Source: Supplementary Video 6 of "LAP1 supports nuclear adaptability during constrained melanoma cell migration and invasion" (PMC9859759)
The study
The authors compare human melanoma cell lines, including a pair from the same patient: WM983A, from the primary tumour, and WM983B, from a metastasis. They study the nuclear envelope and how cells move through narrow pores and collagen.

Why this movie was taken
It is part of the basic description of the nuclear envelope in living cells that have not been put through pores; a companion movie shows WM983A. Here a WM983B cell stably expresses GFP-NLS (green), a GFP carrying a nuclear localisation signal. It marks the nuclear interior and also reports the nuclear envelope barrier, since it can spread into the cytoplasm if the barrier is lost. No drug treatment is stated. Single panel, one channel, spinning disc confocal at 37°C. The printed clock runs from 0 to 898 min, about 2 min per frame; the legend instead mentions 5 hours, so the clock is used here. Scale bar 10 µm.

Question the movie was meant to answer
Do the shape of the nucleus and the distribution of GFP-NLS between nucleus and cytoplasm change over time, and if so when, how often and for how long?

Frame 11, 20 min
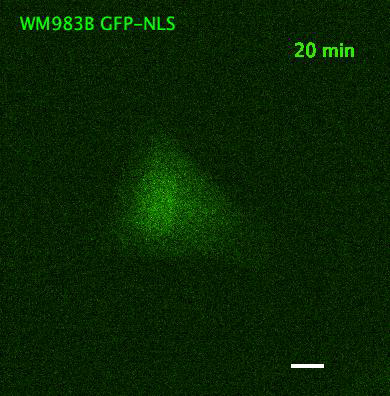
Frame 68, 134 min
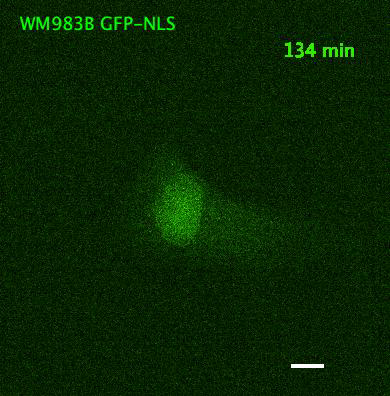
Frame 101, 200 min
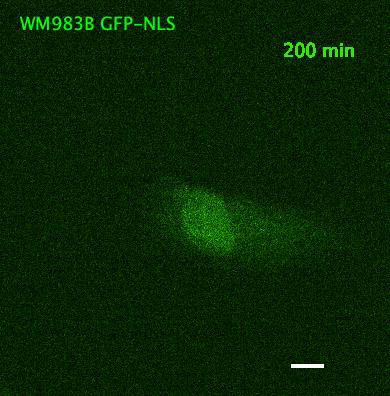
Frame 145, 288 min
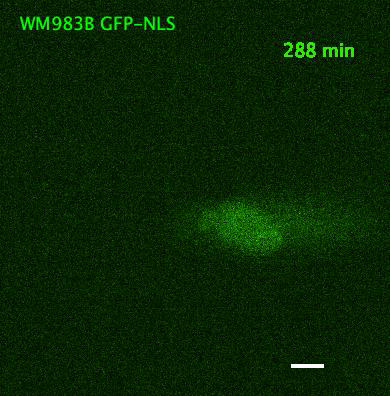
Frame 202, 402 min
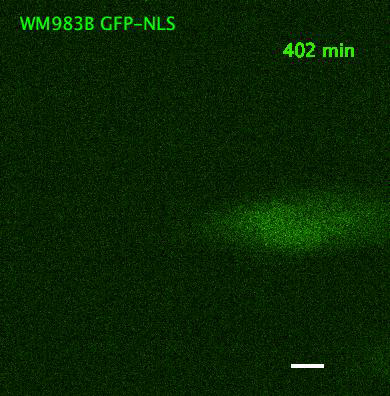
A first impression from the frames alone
Ruptures cluster while the bleb is lateral or trailing and largely stop once the bleb pole leads. Seen: eight abrupt losses of nuclear GFP-NLS with cytoplasmic rise occur by 312 min. From about 134 min the nucleus moves toward the broad cytoplasmic side, with the bleb at its rear from about 230 min. Nuclear advance stops near 352 min and the cell reverses. The bleb then lies at the leading pole and grows for hours, with only a possible small leak at 436 min and a probable partial one at 842 min. Inference: the position of a weak site relative to cell polarity (for example rear actomyosin squeezing) may set rupture risk more than the presence or size of a bleb. Against this, the first two ruptures precede clear rearward placement. Alternatives are gradual lamina reinforcement, falling light stress, or rupture itself helping to trigger repolarisation. One cell with one switch cannot separate these.

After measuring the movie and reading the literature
Nuclear leaks come early, then mostly stop
In one melanoma cell the nucleus leaked strongly eight times in the first five hours and only twice, more weakly, in the next ten. The slowdown overlaps with a reversal in crawling direction, but one cell with one reversal cannot show that the position of the weak spot caused it.

What cannot be tested comes first: this is one cell with one reversal, with no myosin, lamin or light-dose data, and no other movie pairs a tracked bleb with a reversal. The cause of the slowdown is therefore open.

GFP tagged for nuclear import reports when the nuclear barrier fails: the nucleus dims abruptly and the cytoplasm brightens. Eight strong leaks occur at 20, 40, 136, 160, 186, 214, 268 and 312 min; only two weaker ones follow, at 436 and 842 min (frames). Frames are not repeated and nuclear signal does not bleach. Synthetic leaks of 30% or more were all found after 490 min, so the lack of sizeable leaks from 490 to 840 min is real; from 312 to 490 min about half of small ones would be missed.

The nucleus moved right until about 352-360 min, then left. None of the strong leaks had a clearly leading bleb. But in five of eight the bleb was lateral (four measured at 76-121 degrees, one by eye), and only 136 (one measured frame), 268 and 312 min were clearly rearward. Both late leaks occurred with the bleb leading (20 and 53 degrees). The description stands; that position sets the risk does not follow.

More counts against it: the last strong leak came about 40 min before reversal, and an earlier gap lasted 96 min, so the change cannot be dated to the reversal. The bleb still trailed from 312 to about 350 min without another strong step. Cytoplasm stayed mainly on the right until about 500 min, so the bleb led by motion, not by cell shape. One WM983A cell in Video 5 leaks at about 256, 356 and 372 min, then shows no tracked large leak, with no clear reversal.

A plainer guess is that a young bleb ruptures in a burst and later becomes quieter. The bleb is visible one frame before the first rupture, and PMC13761373 reports rupture soon after bleb formation and only a few per bleb. A fall in contractility is possible, since rupture needs ROCK. Against this, the nucleus stayed elongated and the bleb measured larger during the quiet period, and neither bleb age nor contractility was measured.

The paper pictures this same cell for its first five hours and pools rates without time or direction. The later quiet phase is not shown in what I read. It is a weak lead from one cell, not a finding.

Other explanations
1. Bleb position relative to polarity sets rupture risk (first reader), about 12%. For: none of 8 strong events had a clearly leading bleb; only 2 weaker ones in about 9 h with the bleb mostly leading. Against: one switch in one cell; 5 of 8 strong events with a lateral bleb; 2 of 2 late events DID occur with a leading bleb; no strong step from 312 to about 350 min although the bleb still trailed, nor in the last 24 min when it was lateral again (about 100-120 deg) - both spells short. The last strong rupture precedes reversal by about 40 min, within the longest earlier gap of 96 min, so the change cannot be dated to the reversal. Cytoplasm lay mainly on the right until about 500 min, so leading by motion was not leading by cell shape.
2. A prolonged last leak helped repolarise the cell, about 10%. For: nuclear signal kept falling 312-360 min (-0.49+-0.09 %/min), about 48 min, against a maximum near 38 min in Fig 2i for WM983B (read from the plot). Against: signal rose in the first 18 min after 312 (0.43+-0.26 %/min), so resealing and new small leaks, or thinning, are possible; seven earlier ruptures caused no reversal.
3. Missed leaks while the nucleus was empty, about 10% as main cause: partly true for 312-490 min, excluded for sizeable leaks in 490-840 min.
4. Falling light stress, focus or bleaching, about 8%: signal rises, but illumination history is unknown and adaptation to light is untested.
5. Chance clustering, about 5% (post hoc p=0.005).
Remaining 10%: a cause not considered.

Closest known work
PMC13761373 (opened, keyword passages), nearest: single blebs tracked with GFP-NLS, rupture soon after bleb formation, several ruptures per bleb, long-lived blebs. Differs: MEF and HT1080; passages read contain no analysis of direction of travel. Left as new: only the bleb angle to motion around a reversal, in one cell.
PMC9859759 (source, opened): same cell, first five hours, pooled rates, no position analysis.
PMC8928808 (opened, keyword passages): fast strain and curvature dilute lamin at the leading tip and favour rupture, in pores and pipettes; if anything this predicts front ruptures, opposite to the proposal.
PMC5527285 (abstract only): Rho-ROCK actomyosin drives rupture. PMC8657813 (abstract only): compressive force at weak lamina, and BROX in repair.
Eight searches gave no direct test of front versus rear bleb position on flat substrate.

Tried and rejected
Fixed-threshold N/C ratio: cytoplasm mask grows with each leak, so replaced by event-locked masks. Nuclear-step detector at 3 SD found 7 steps and missed 160, 436 and 842 min. Automatic bleb angle flips by about 180 deg in some frames, mostly 312-490 min and some near 214-240 min, where the emptied nucleus merges with cytoplasm; position at 436 min was judged by eye. Slow dips near 580 and 640 min not accepted: below 2.5 SD in a check and bleb stays bright. Cytoplasmic-flash detector on Video 5 missed the visible 356 and 372 min leaks, so its negatives are not used; the nuclear-drop test that found them is. That track starts at 262 min, so 256 min rests on a check. Recovery slopes over 36 min are contaminated by the next rupture after 20 and 160 min and are not used.

